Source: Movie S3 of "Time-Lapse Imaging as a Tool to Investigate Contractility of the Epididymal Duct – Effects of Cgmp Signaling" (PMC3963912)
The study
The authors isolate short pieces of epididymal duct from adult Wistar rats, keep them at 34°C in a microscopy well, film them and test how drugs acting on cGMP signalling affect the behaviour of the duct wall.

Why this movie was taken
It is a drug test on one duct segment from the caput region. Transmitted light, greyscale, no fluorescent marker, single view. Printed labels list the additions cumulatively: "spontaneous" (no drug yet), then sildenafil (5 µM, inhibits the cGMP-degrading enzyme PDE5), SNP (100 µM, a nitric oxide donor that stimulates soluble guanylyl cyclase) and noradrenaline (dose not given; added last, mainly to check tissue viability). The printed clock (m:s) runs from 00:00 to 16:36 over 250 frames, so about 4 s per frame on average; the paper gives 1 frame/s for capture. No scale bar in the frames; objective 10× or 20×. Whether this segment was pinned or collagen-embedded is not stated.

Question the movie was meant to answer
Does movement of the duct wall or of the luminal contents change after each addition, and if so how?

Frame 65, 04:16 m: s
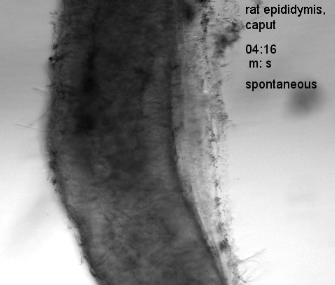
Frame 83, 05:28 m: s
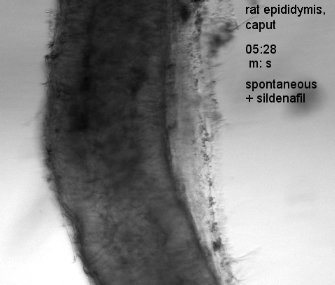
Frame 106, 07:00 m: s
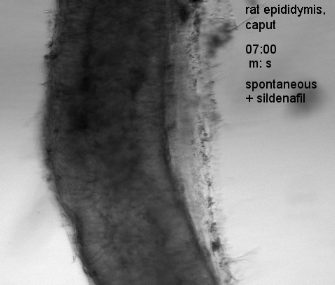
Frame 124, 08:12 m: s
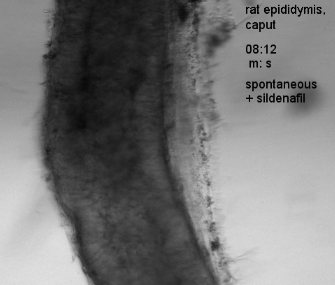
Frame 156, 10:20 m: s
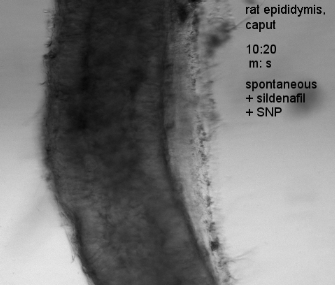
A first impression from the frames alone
The spontaneous rhythm stops abruptly instead of slowing or fading. Seen: near-full-size squeezes (3% at 04:40, others up to 05:12) continue past the sildenafil label at 05:00, then no clear squeeze appears for almost seven minutes. There is no visible run of longer gaps or smaller twitches first. Established: in organ baths, sildenafil lowers epididymal contraction frequency, and cGMP relaxes smooth muscle. Inference: an all-or-none stop within about 20 s of the label suggests a pacemaking threshold was crossed, or the source driving this segment was silenced, rather than force being lost gradually. The speed also leaves open an effect of the addition itself (flow, temperature, solvent) or a label that lags the true addition.

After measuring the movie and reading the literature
Duct rhythm stops fast, with weak later movements
In one piece of rat epididymal duct the regular squeezing stopped 16 to 40 seconds after the sildenafil label without first slowing down, although small movements continued; the paper's own Figure 3C already plots this stop.

What cannot be tested comes first: there is no vehicle addition, no untreated segment filmed as long, and no measure of calcium or force. The cause of the stop, and its mechanism, therefore remain inference from one duct segment.

The epididymal duct is wrapped in smooth muscle that squeezes rhythmically. The first reader saw this rhythm end suddenly after sildenafil, a drug that lets cGMP accumulate, and proposed an all-or-none switch-off.

The quick stop is real. Six pieces of wall were tracked. Before the label at 05:00 there were 17 shifts above 1 pixel, and neighbouring pieces moved differently, as in local squeezing. The last full beats come at 05:12-05:16. Deformation then falls about six- to sevenfold. The movie samples every 4 s, but the paper's Figure 3C plots the same duct at 1 frame per second: by eye, beats stay about 7-15 s apart until a last full one about 16 s after the arrow. There is no run of lengthening gaps.

Parts of the observation fail. One more beat at 05:40 has a normal shift (6 of 17 earlier events were smaller) but low deformation (below 16 of 17), so the stop lies between 16 and 40 s. Thirteen smaller events follow, three above 1 pixel, and they grow before the noradrenaline label at 13:20. These late events deform the wall less for their size than earlier beats (ratio 0.38 against 0.74, p=0.009), as if tugged from outside the view. But the two sets overlap, and one of the background marks partly moves too (r about 0.4).

Sildenafil is the likeliest cause (0.6): it lowered caput frequency significantly in the paper's set. Against it, beating continued in the only other sildenafil movie, S4 (0 of 1 repeats). The addition itself also remains a rival: background light dipped in the same seconds and the duct moved 2.4-4.9 pixels, against at most 0.7 around SNP. A chance pause is less likely: the longest earlier quiet run was three frames, and three untreated caput traces in Figure 2 show no such pause. Normal spacing to the end argues against slowing. It does not separate loss of rhythm from a rapid loss of strength, so a threshold is not established.

The finding is published. The text says sildenafil slowed contractions 'or even abolished them', citing this movie and Figure 3C; 'complete loss of contractility' slightly overstates it. Abstracts from the same group report lowered frequency, not arrest. What is left is a description of how one segment stopped. Vehicle controls and calcium imaging along a longer segment would show whether cGMP silences the rhythm or only this stretch.

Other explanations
(1) Disturbance by the addition (flow, temperature, solvent). For: background dip and 2.4-4.9 px displacement in the same seconds; no vehicle. Against: the SNP addition moved tiles at most 0.7 px, though onto an already still duct; the S4 addition did not stop beating; quiet lasts minutes. About 0.25 as main cause.
(2) Coincidental pause or run-down. For: movement grows before noradrenaline; no time control. Against: timing; longest earlier quiet run 3 frames; the 3 caput traces in Fig 2 show no such pause in about 7 min, by eye. About 0.1.
(3) Rapid loss of strength, not of rhythm. For: low deformation at 05:40 and 13 smaller events later. Against: last full beat is full size and shift at 05:40 is normal. About 0.35; compatible with sildenafil as cause.
(4) A source outside the view still tugs on a quiet stretch. For: the 13 late events deform the wall less for their shift than the 17 early ones (median ratio 0.38 vs 0.74, p=0.009). Against: ratios overlap (3 of 13 late events are at 0.69-0.98), a faint background mark partly co-moves, and weak uniform contraction could look alike. About 0.25.
(5) Sampling at 4 s hides slowing. Against: Fig 3C at 1 frame/s. Below 0.05.
(6) Label lag of seconds cannot be excluded; it changes latency, not shape.

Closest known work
PMC3963912, opened: nearest and the source; same movie, same stop, plotted in Fig 3C. Left as new: only the description of how it stops (normal spacing, one low-deformation beat, small near-rigid later shifts), n=1.
PMC3765674, opened: same group; sildenafil, NO and ANP reduce epididymal frequency; no arrest described.
PMC3363242, opened: same group; organ baths, sildenafil lowers frequency, additive with ANP and NO; no arrest described.
PMC12578713, not opened, search abstract only: PDE inhibitors in pig urethra.
Mewe 2006 and Mietens 2012 are cited in those abstracts but were not opened, so arrest may be described there.

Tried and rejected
My first draft called the 05:40 beat half-size; the ranking in a check shows its shift is normal and only its deformation is low, so this was withdrawn. The draft also said the SNP addition caused no shift; it was up to 0.7 px. Left-wall tracker after noradrenaline hits its search limit, not used there. First blob tracker failed on overlay text; replaced by regression with a positive control. S4 frame differences rise after sildenafil (4.1, 5.3, 7.2) but at 6 s per frame give no beat rate. S1 decimated to 4 s kept 78-97% of its range. Splice at the stop: no duplicates, same features before and after.

